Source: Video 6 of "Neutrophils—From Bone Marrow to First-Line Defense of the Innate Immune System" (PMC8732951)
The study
A review of neutrophil (PMN) biology, illustrated with the authors' laboratory's own in vitro live imaging. In this assay, neutrophils are embedded in a 3D collagen matrix and exposed to a gradient of the chemoattractant fMLP.

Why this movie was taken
It illustrates the discussion of how neutrophil defence functions relate to each other when the cells meet bacteria. The setup is stated to equal that of Video 1: neutrophils in collagen with E. coli stained red. The frames show a grey transmitted-light image with colour overlays. Colours are not defined for this movie; in related movies blue is DAPI (a DNA dye) and red is dihydrorhodamine (reactive oxygen species), so whether red here is bacteria, oxidant or both is unsure. Single panel; magnification changes (scale bar 20 µm in the first frame, 15 µm in the last). The printed elapsed clock runs from about 0:19:52 to 2:33:44; frame interval not stated.

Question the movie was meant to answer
What happens over time to a neutrophil and the bacteria it encounters, and does the fluorescence signal change?

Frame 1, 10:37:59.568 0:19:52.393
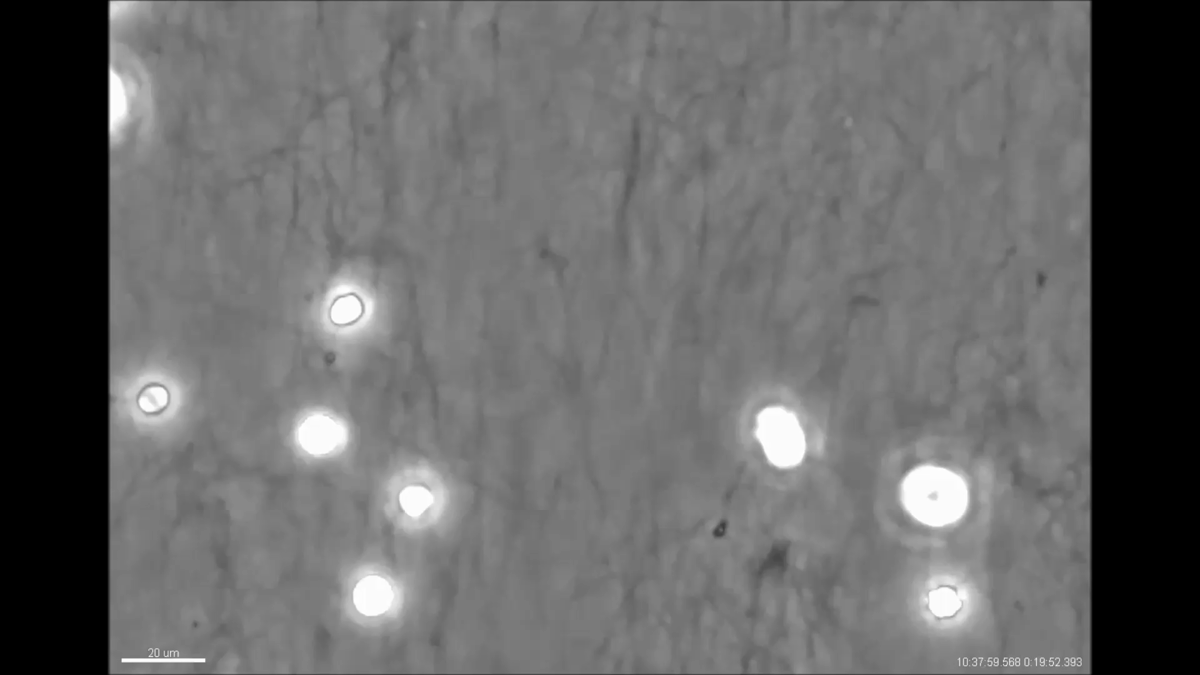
Human-type neutrophils sit here in a 3D collagen gel, a stand-in for the tissue they enter after leaving the blood. They normally sense bacterial formyl peptides such as fMLP through G-protein-coupled receptors, polarise actin into a leading front, and squeeze between fibres. On contact they engulf bacteria, then kill them in phagosomes with granule enzymes and oxidants made by NADPH oxidase. Some strongly stimulated neutrophils instead release decondensed chromatin as extracellular traps (NETs). By following cells with E. coli for over two hours, the experiment can show which of these functions occur, in what order, and whether they end in death.

At about 20 minutes, most of the neutrophils are rounded and scattered singly, roughly 8–15 µm across, with bright phase-type halos that hide their nuclei and granules. One is oval, which could be early polarisation, but a single frame cannot show movement, so a round cell here may be resting or may be crawling between shape changes. The faint dark strands between them are probably collagen fibres. The image displays no fluorescence, so it cannot tell whether labelled bacteria, oxidant or exposed DNA are present. The few small dark bodies in the gel cannot be identified as bacteria. The membranes of the bright cells are apparently intact.

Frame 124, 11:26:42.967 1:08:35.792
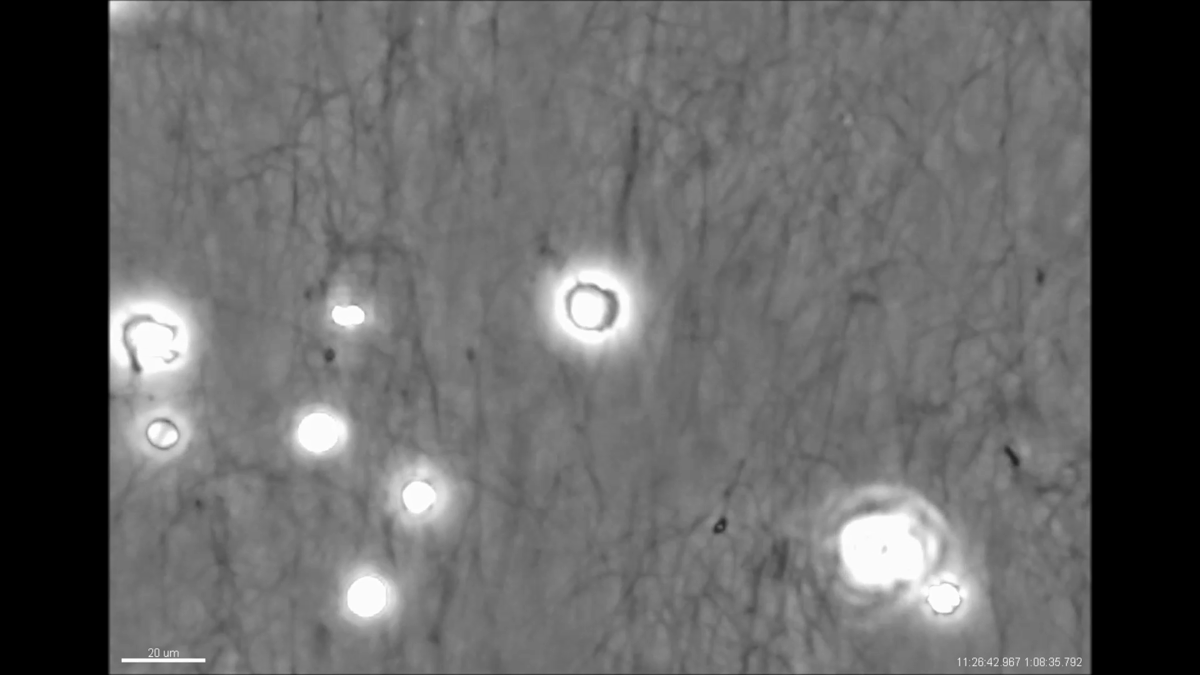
The neutrophils fall into migrating and stationary cells. The oval cell crosses about 50 µm of collagen net in 14 minutes (about 3.5 µm/min), in bursts of up to 10 µm/min with changes of shape and direction, then stays near one spot, where by about 0:53 it has broadened and gained a dark rim. That looks like arrest and spreading, perhaps after a stop signal or contact with a target, though movement in depth could contribute. Crawling of this kind normally relies on actin protrusion at the front and myosin contraction at the rear.

A second neutrophil crawls in from the left edge, passes the small banded round cell trailing a long dark process, probably a stretched uropod, and stops beside it with a dark, irregular outline of its own. The banded cell ends up displaced by about 9 µm, probably pushed or dragged. A large neutrophil passes the lower-right round cell, leaves the field and returns to settle there. Three round cells stay put; another becomes smaller and two-lobed, from shrinkage or tilting.

Small dark bodies, some rod-like, come and go in the gel and could be E. coli. With no fluorescence displayed, neither uptake, oxidant nor NET release is shown.

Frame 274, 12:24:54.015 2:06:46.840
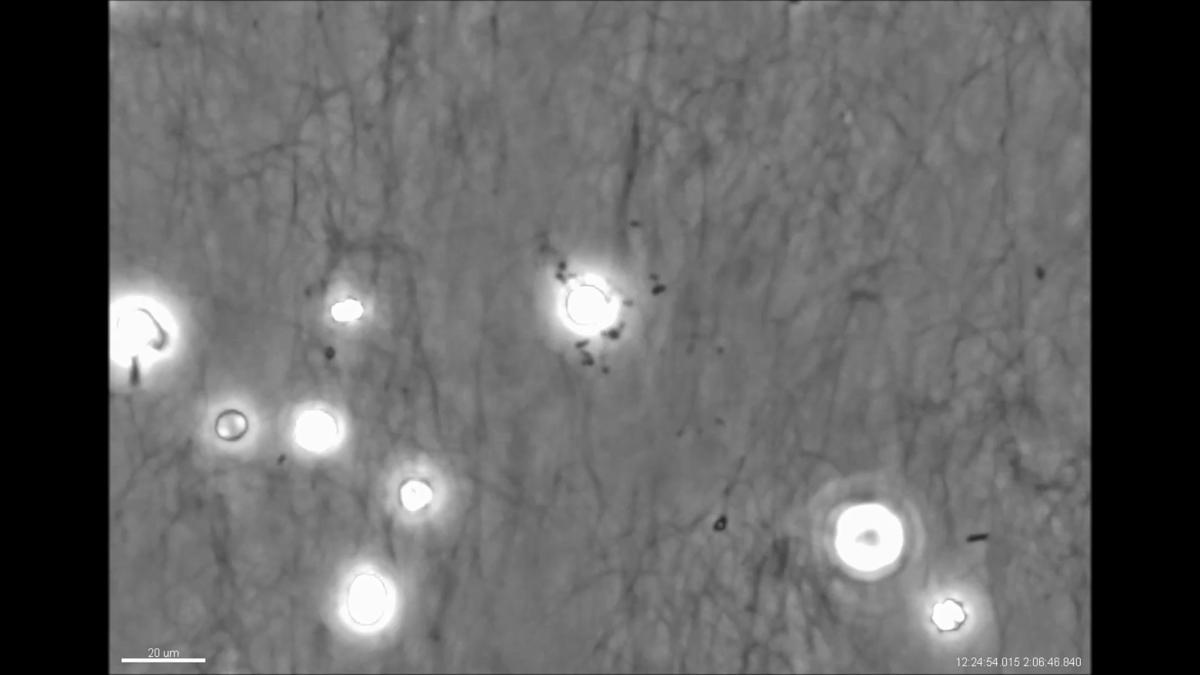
The central neutrophil, arrested for about an hour, abruptly changes state: it probably loses containment of bacteria. Its dark rim grows thicker and more irregular until 1:56:51. At 1:57:19 dark bodies appear along its edge, and by 1:59 the dark rim has shrunk to a thin line around a compact bright body ringed by a dozen or so of them, each 2–3 µm long. By 2:06 some lie well away from the cell while others stay beside it. *E. coli* fits that size, and about two minutes is far too quick for division to produce so many. Release through a ruptured membrane, or dispersal of a surface cluster, is therefore likelier; shed cell fragments remain possible. The rim may have been partly bacteria rather than spread cytoplasm.

A rod in the gel keeps reorienting, which fits a free bacterium, although Brownian rotation would look the same. The large lower-right neutrophil rounds and stops, while the lowest round cell enlarges from about 1:40, roughly doubling its bright area by 2:03, perhaps swelling. The small banded cell drifts back and forth and turns, suggesting passive displacement. No fluorescence is displayed, so oxidant and NET release remain unshown.

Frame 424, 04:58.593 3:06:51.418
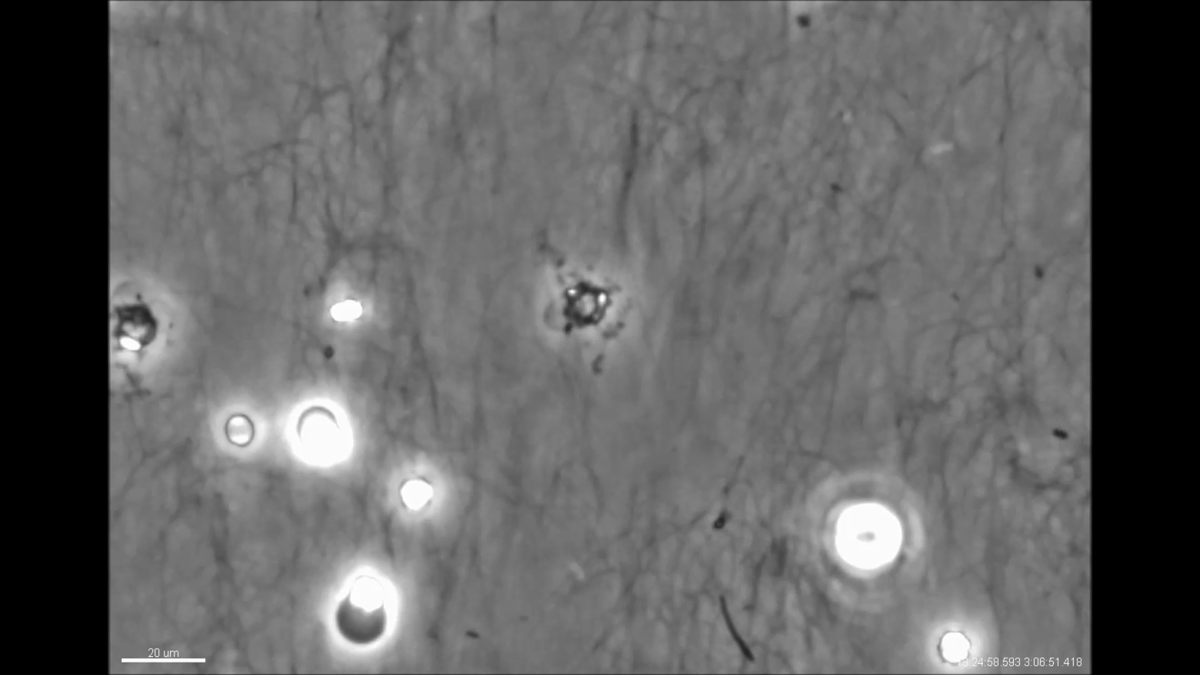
Neutrophils are now dying one at a time, by apparent lysis in a repeated sequence. The central cell is a bright sphere at 2:11:31 and by 2:12:27 a dark, granular remnant with a pale bleb; it never recovers. The neutrophil at the left edge, which earlier stopped crawling and acquired a dark outline, follows: dark bodies collect beneath it from about 2:14, its outline fades to a smooth bright sphere by 2:30, and it collapses between 2:47:56 and 2:48:53. Losing phase brightness within a minute suggests that the membrane fails and dense cytoplasm leaks out.

A probable DAPI signal, displayed only intermittently between 2:36 and 2:47, marks the central remnant and no bright cell, including the left one just before it collapses. DNA is therefore accessible in the dead cell only. This confirms membrane failure but does not separate bacterial toxins, oxidant damage or NET-type death as the cause.

In the central cell the bodies appeared well before lysis, which favours a surface cluster or an earlier, limited breach. Several stay close and do not visibly multiply.

The lowest neutrophil changes more slowly: from about 2:25 a clear-to-dark compartment expands beneath its bright body, probably a swelling vacuole or bleb. Its enlarged neighbour develops a similar crescent. Free rods still reorient, so some bacteria evidently remain uncaptured.

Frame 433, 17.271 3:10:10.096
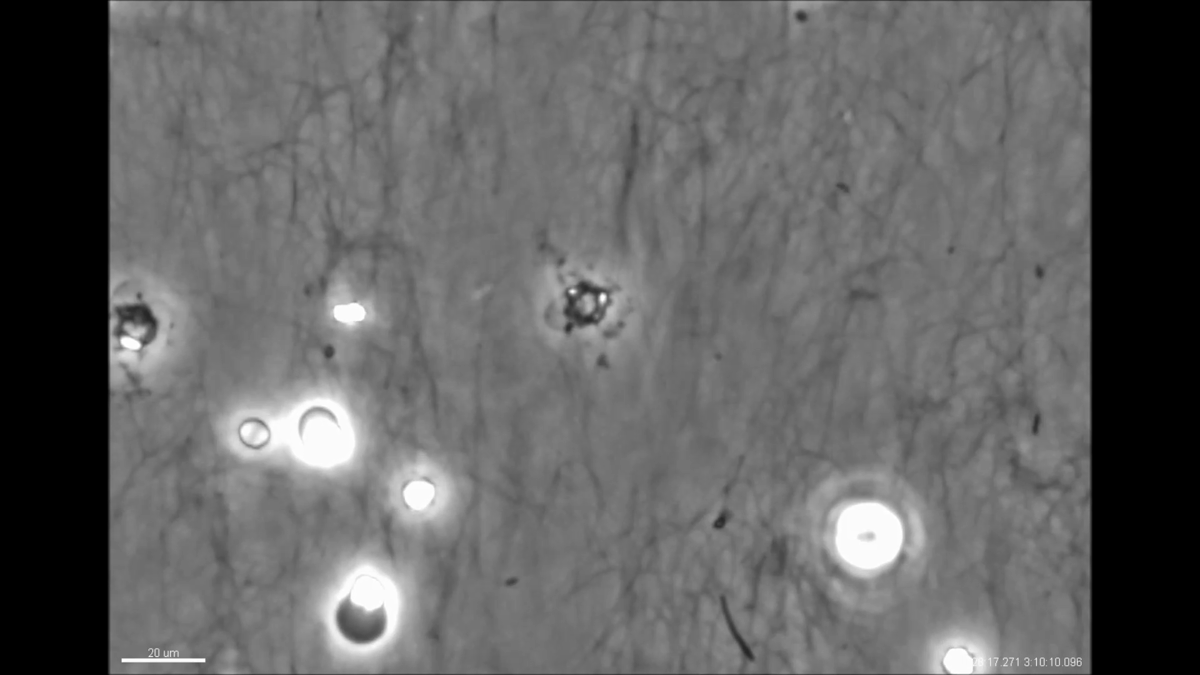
The damaged neutrophils have reached a plateau. Over these three minutes the two lysed remnants keep their shape, and the clear-to-dark compartment in the lowest cell and the crescent in its enlarged neighbour barely grow, so any swelling is slow or paused and neither cell bursts. No surviving neutrophil extends a front toward the bacteria or remnants.

What does move is probably passive. The small banded cell drifts about 4 µm toward the enlarged cell as its band turns, without polarising, and the small lower-right cell shifts about 3 µm. A rod near the lowest neutrophil, if it is the same one throughout, wanders 7–10 µm per minute and changes direction; another turns end to end in place. Swimming *E. coli* covers that distance in about a second, whereas Brownian motion in fluid-filled pores could explain these steps, so the turning does not show that the rods are alive. One dark body beside the central remnant turns but stays close, perhaps tethered to debris. No fluorescence is displayed in these minutes, so DNA access in the second remnant cannot be judged.

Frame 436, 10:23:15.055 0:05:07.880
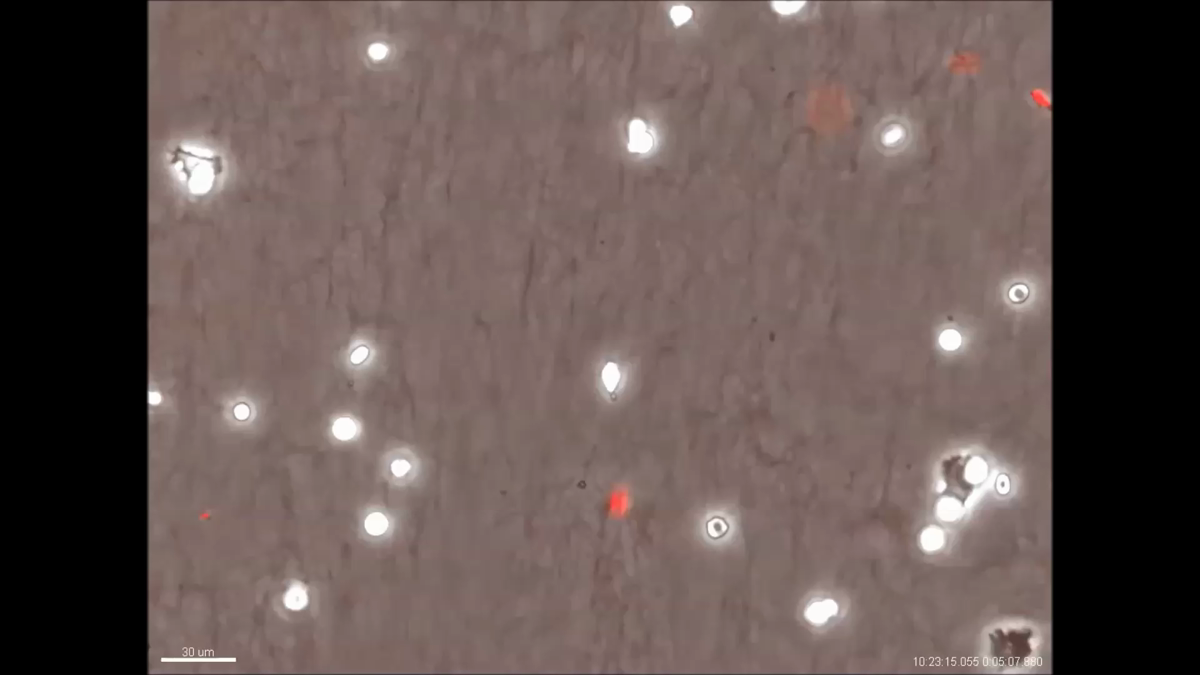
The same gel is now seen from five minutes into its recording, with fluorescence shown: both clocks imply one start, at 10:18:07, so this precedes the lysis just described. Most neutrophils are still round, refractile and about 9 µm across. One near the centre is teardrop-shaped with a small knob at one end, perhaps an early front and trailing uropod, and another farther toward the lower right is elongated, but no cell visibly moves yet.

A red label is present, and none of it overlaps a refractile neutrophil, which favours stained *E. coli* over neutrophil oxidant. The smallest body, about 2 × 4 µm, fits one or two bacteria; larger or hazier patches could be clumps or out-of-focus bacteria, or stained dead cells. The nearest patch lies about 50 µm from the teardrop neutrophil.

Several neutrophils already touch a dark, ragged, unlabelled mass, perhaps a spread or damaged cell; whether they were recruited is unknown. Such masses this early mean that dark texture alone does not prove bacteria-driven lysis.

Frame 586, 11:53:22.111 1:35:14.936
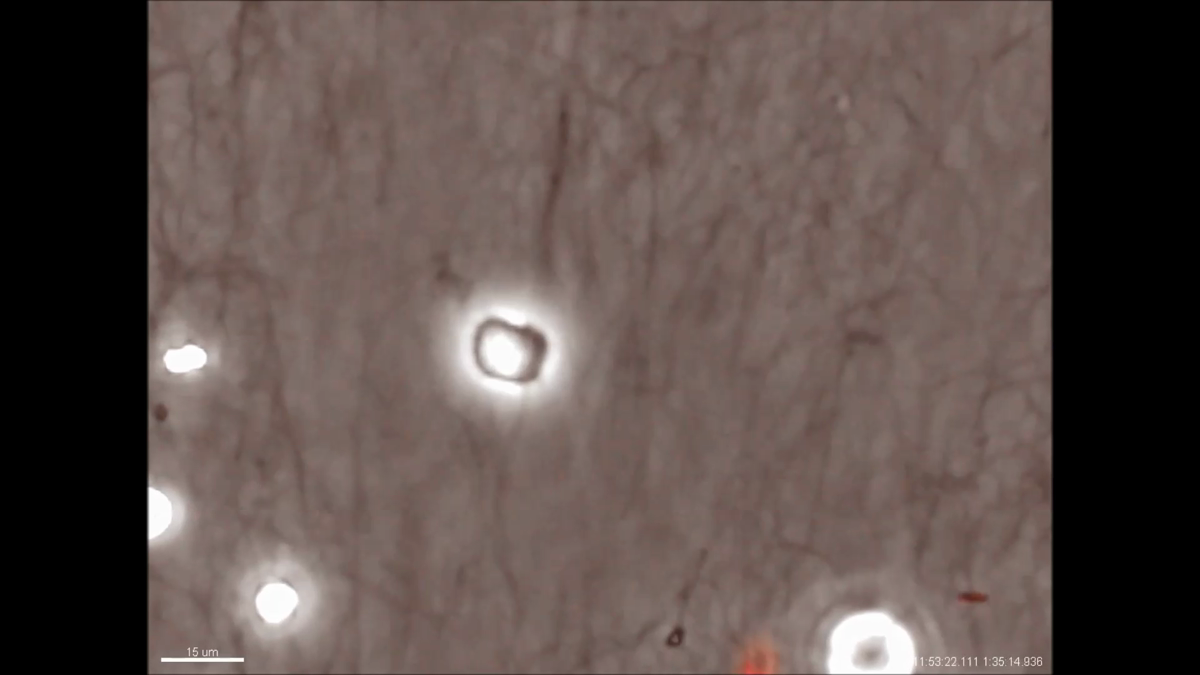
The central neutrophil hunts toward a stained target, meets it, leaves and then arrests. The teardrop cell starts about 50 µm from the nearest red patch, closes to 14 µm by 0:13:35 and overlaps it in projection at about 0:16. By 0:18 it is moving off again, and it stops roughly 70 µm away by about 0:37. The approach fits chemotaxis, though one track cannot exclude chance. The patch keeps its visible area of about 115 µm² before and after, so the neutrophil does not visibly take it up; it may also have passed at another depth.

From about 0:52 the arrested cell has a dark rim, reaching about 13 µm across, that changes outline and briefly extends a corner. This suggests continuing cortical actin activity without net crawling. The rim carries no visible red label, giving no evidence that it contains stained bacteria.

A large neutrophil also crawls in, passes a stationary round one, leaves the field, returns and settles about 20 µm from a red body. A red rod, dark in phase, turns and drifts nearby from about 0:44, supporting stained *E. coli* that remain free; its label and dark body sometimes separate, probably because it moves between exposures. No lysis of these cells is evident.

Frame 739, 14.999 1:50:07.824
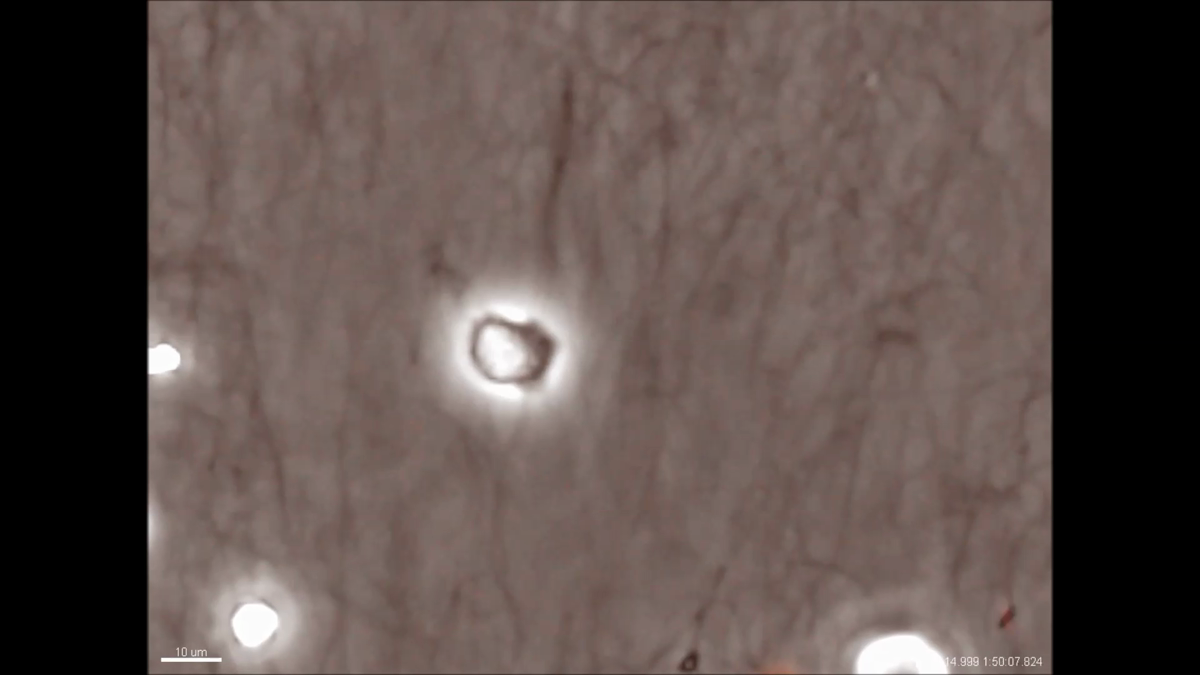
The central neutrophil stays arrested but keeps remodelling its edge. The dark cytoplasm thickens slightly on the side facing away from the left-hand cells, so the cell lengthens from about 13 to 14 µm with no net movement. Slow actin-driven spreading, or material gathering under the membrane, could do this. No red label appears in the thickened part, so stained bacteria are not visibly accumulating there; unstained ones cannot be excluded.

The other neutrophils do not crawl; their apparent outward shift is the magnification increasing. The large one is about 18 µm from a stained rod yet extends no front toward it.

That rod, probably *E. coli*, is 5–6 µm long when seen side-on, so it may be a dividing cell or a pair. It lies crosswise, lengthwise or nearly end-on from one image to the next and wanders over an area about 10 µm wide, although it ends only 2–3 µm from where it began. It is therefore free to move, perhaps loosely caged in a pore, rather than firmly tethered. Brownian motion could explain both the turning and the wandering, so viability remains unknown. Neither uptake nor lysis is visible.

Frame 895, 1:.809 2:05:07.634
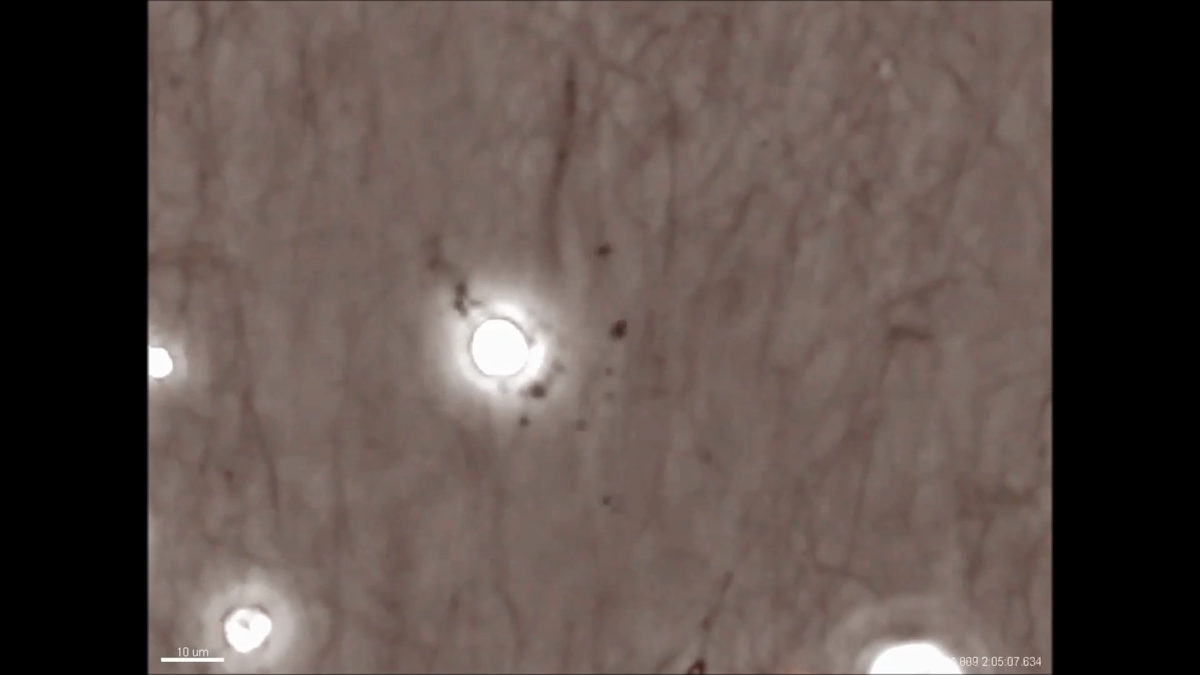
The central neutrophil rounds up and sheds or releases a cluster of dark bodies, in a burst lasting about a minute and a half. At 1:57:03 its thick dark cytoplasm is still intact; by 1:57:10 bodies emerge along a ragged edge; by 1:58:33 the thick rim has collapsed to a thin outline, leaving a bright cell ringed by roughly a dozen bodies that contracts to a sphere about 9 µm wide by 2:05. Some bodies then disperse, reaching about 30 µm by 2:05, a distance Brownian motion could cover; others stay beside the cell. Since they appear as the rim disappears, it probably contained or carried them. *E. coli* leaving ruptured compartments fits, but surface bacteria released as the cell retracts, or apoptosis-like fragments, remain possible. None shows clear red label, although the stained rod in the same field is still plainly labelled; growth inside the cell could have diluted a stain, though this is a guess.

The sphere stays refractile, so full lysis has not occurred.

The lower-left cell develops a lasting dark internal patch, possibly early damage. The stained rod moves about 10 µm and leaves view after 1:57:38, uncaptured.

